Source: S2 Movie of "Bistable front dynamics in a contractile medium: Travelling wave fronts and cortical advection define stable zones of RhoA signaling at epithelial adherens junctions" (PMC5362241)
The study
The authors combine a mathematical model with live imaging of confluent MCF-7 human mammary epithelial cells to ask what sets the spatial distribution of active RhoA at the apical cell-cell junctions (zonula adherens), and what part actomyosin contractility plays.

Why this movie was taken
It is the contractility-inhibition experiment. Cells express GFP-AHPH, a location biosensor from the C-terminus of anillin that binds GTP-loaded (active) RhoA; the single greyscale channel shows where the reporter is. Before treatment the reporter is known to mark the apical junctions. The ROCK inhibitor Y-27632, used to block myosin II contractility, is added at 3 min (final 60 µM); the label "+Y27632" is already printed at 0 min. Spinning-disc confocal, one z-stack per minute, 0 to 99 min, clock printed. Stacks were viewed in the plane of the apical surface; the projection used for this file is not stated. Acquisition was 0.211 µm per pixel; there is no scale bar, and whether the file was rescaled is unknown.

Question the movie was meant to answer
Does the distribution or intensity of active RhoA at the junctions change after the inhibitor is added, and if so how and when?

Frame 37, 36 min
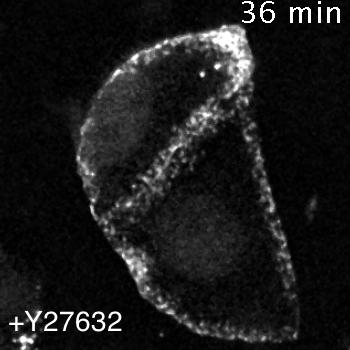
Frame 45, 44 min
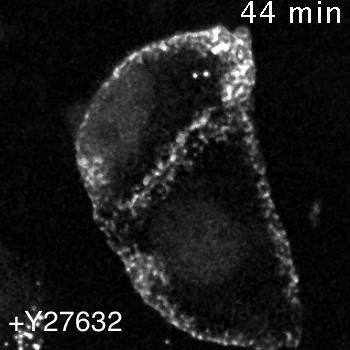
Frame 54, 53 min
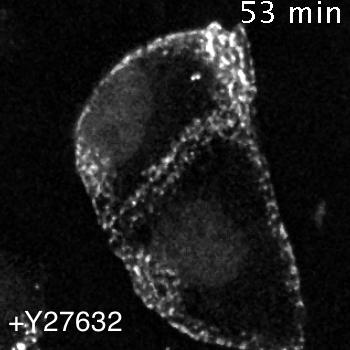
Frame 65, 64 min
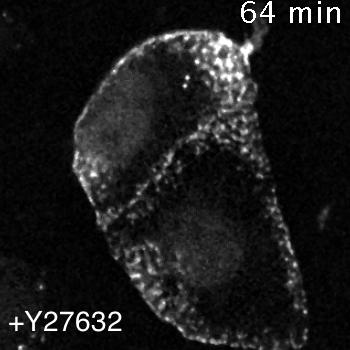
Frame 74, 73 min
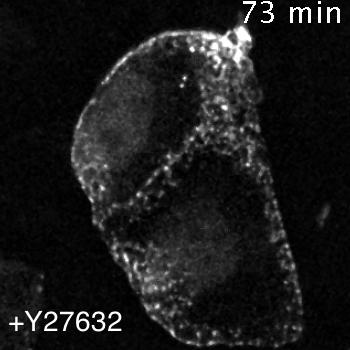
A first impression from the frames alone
Active-RhoA reporter forms broad corner domains that grow inward but keep fairly sharp inner edges. Seen: AHPH accumulates in broad meshes at cell corners and keeps a distinct edge against a dark cell interior for tens of minutes, while the shared junction loses reporter. Simple diffusion of a released reporter should give a gradient and a brighter interior, and neither is obvious. Inference: once contractile focusing weakens, RhoA activation may spread as a self-reinforcing front that stalls, as expected of a bistable system. The domain edge may instead be the edge of sloping or folded membrane.

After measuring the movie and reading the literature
Active-RhoA corner patches spread with inward-drifting spots
After ROCK is blocked, a reporter of active RhoA builds broad speckled patches at the corners of two cells, and in one of the four patches the speckles drift into the cell along with the advancing edge, which a wave of activation through a motionless cortex would not do; the cause of the drift is untested.

The deciding tests (membrane marker, binding-dead reporter, x-z views, actin imaging) cannot be run on this file, so the cause is untested. What follows is one cell pair in one movie.

Two MCF-7 cells expressing an active-RhoA reporter receive a ROCK inhibitor at 3 min. The first reader saw broad corner meshes with fairly sharp inner edges and proposed a self-reinforcing front that stalls. Accumulation is real in 4 of 4 corner domains, while the shared junction halves, the cytoplasm darkens and the nuclei do not. A clear sharp edge holds in 1 of 4, the upper right, about 13 px wide against 5 px for the cell's outer border. Growth followed by a stall is clear only there; the lower adjoining corner slows but keeps advancing, and the upper left appears without visible growth.

Does the mesh stand still while its edge advances? At the lower adjoining corner it does not: speckles near the front move at 1.63, 1.47 and 1.43 px/min while the edge moves at 1.72, 1.05 and 0.54; a synthetic static mesh returns zero. Cell drift is about 0.4 px/min. The inner part of the curved-border domain also drifts inward.

Several measurements go against transport as a general account. At frames 30-50 the band further behind the lower front moves at 0.74, slower than the edge. At the upper right, texture moves inward while the edge moves outward. The curved border's outer mesh stops after frame 50. At the shared junction the texture moves no more than the nucleus. In p190B-depleted cells plus drug, patches exist, growing in 3 of 5 windows, with almost no drift. The undrugged control already has a stationary corner mesh, and washout cells also show some texture motion.

I therefore claim only this: in one of four domains, a front through motionless cortex is disfavoured, and transport by cortex, membrane or lamella is the likelier reading (55%). A front plus outward flow, and tilted membrane in projection, remain open.

The source paper reports the broadening, models it with travelling fronts, shows the early mesh in Fig 7B and plots outward streaks in Fig 7D. Its drug simulation removes bistability. The passages read do not measure speckle speed or discuss corners. Contact-to-centre advection is known in worm embryos. The addition is modest.

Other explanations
Likelihoods overlap and do not sum to 1.
1. Bistable activation front that stalls (first reader): about 10% as the main cause. For: UR edge fairly sharp and still after frame 70. Against: LR texture is not static; clear sharp edge in 1 of 4 domains; the paper's model flow runs toward the zone, opposite to LR; its inhibitor simulation removes bistability. Front plus outward flow is not excluded.
2. Sloping, folded or overlapping membrane, or a lamella, seen in a projection not stated for S2: about 40%, and it could also produce the drift. For: paired lines at the shared junction near 26 min, outward shift of the whole LL border by frame 25, blebs at the UR tip, darkening cytoplasm that could mean thinning. Against: corner gain exceeds junction loss, though cytosolic reporter could supply it. Untested.
3. Clustering into patches as in S3: about 20%. For: patches there with emptied border between. Against: different genotype and timing.
4. Passive diffusion alone: about 5%. Against: moving discrete speckles, darkening interior.
5. Display, bleaching or splice artefact: under 5%. Against: smooth frame differences, stable total. Field or cell drift is real (about 0.3-0.5 px/min) but smaller than LR texture speed.

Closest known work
Nearest: PMC5362241 (source, opened): same movie, drug and reporter; reports zone broadening, the front idea, and plots outward streaks. What is left as new: the corner domains and the measured speckle speed against edge speed in one domain.
PMC6776615 (opened, keyword passages): C. elegans, myosin-driven centripetal flow from cell-cell contacts advects aPAR proteins, measured by PIV. Same kind of contact-to-centre transport; differs in protein, system, speed (3-6 um/min against about 0.2-0.3 um/min) and in being myosin-driven.
PMC5629210 (opened, keyword passages): AHPH at Caco-2 junctions reduced through SRGAP1; same reporter, no spreading patches in the passages read.
PMC7140442 (not opened, search opening only): lamellipodial actin at epithelial boundaries after EGF; a lead only.
Eight title/abstract searches of open papers found no report of corner AHPH patches drifting inward under Y-27632; this does not show that none exists.

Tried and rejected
Edge-shape fits at LL and UL: degenerate, no claim. Edge-to-dots correlation of 0.99: contaminated by the dots; with dots masked and other rows, 0.73. Texture-area counts: threshold 5 too near nuclear noise 4.6; the LR texture-edge speed uses the same threshold but borders the dark cytoplasm, and is given only beside the intensity edge. LR intensity edge for frames 10-30 (-7 px/min): algorithm failure, so its near-front band is not used. LR texture bin 5-20: box mostly ahead of the edge. UR texture after frame 50 (r 0.14-0.18): not interpreted. Transport as the explanation for all four domains: rejected for lack of support.

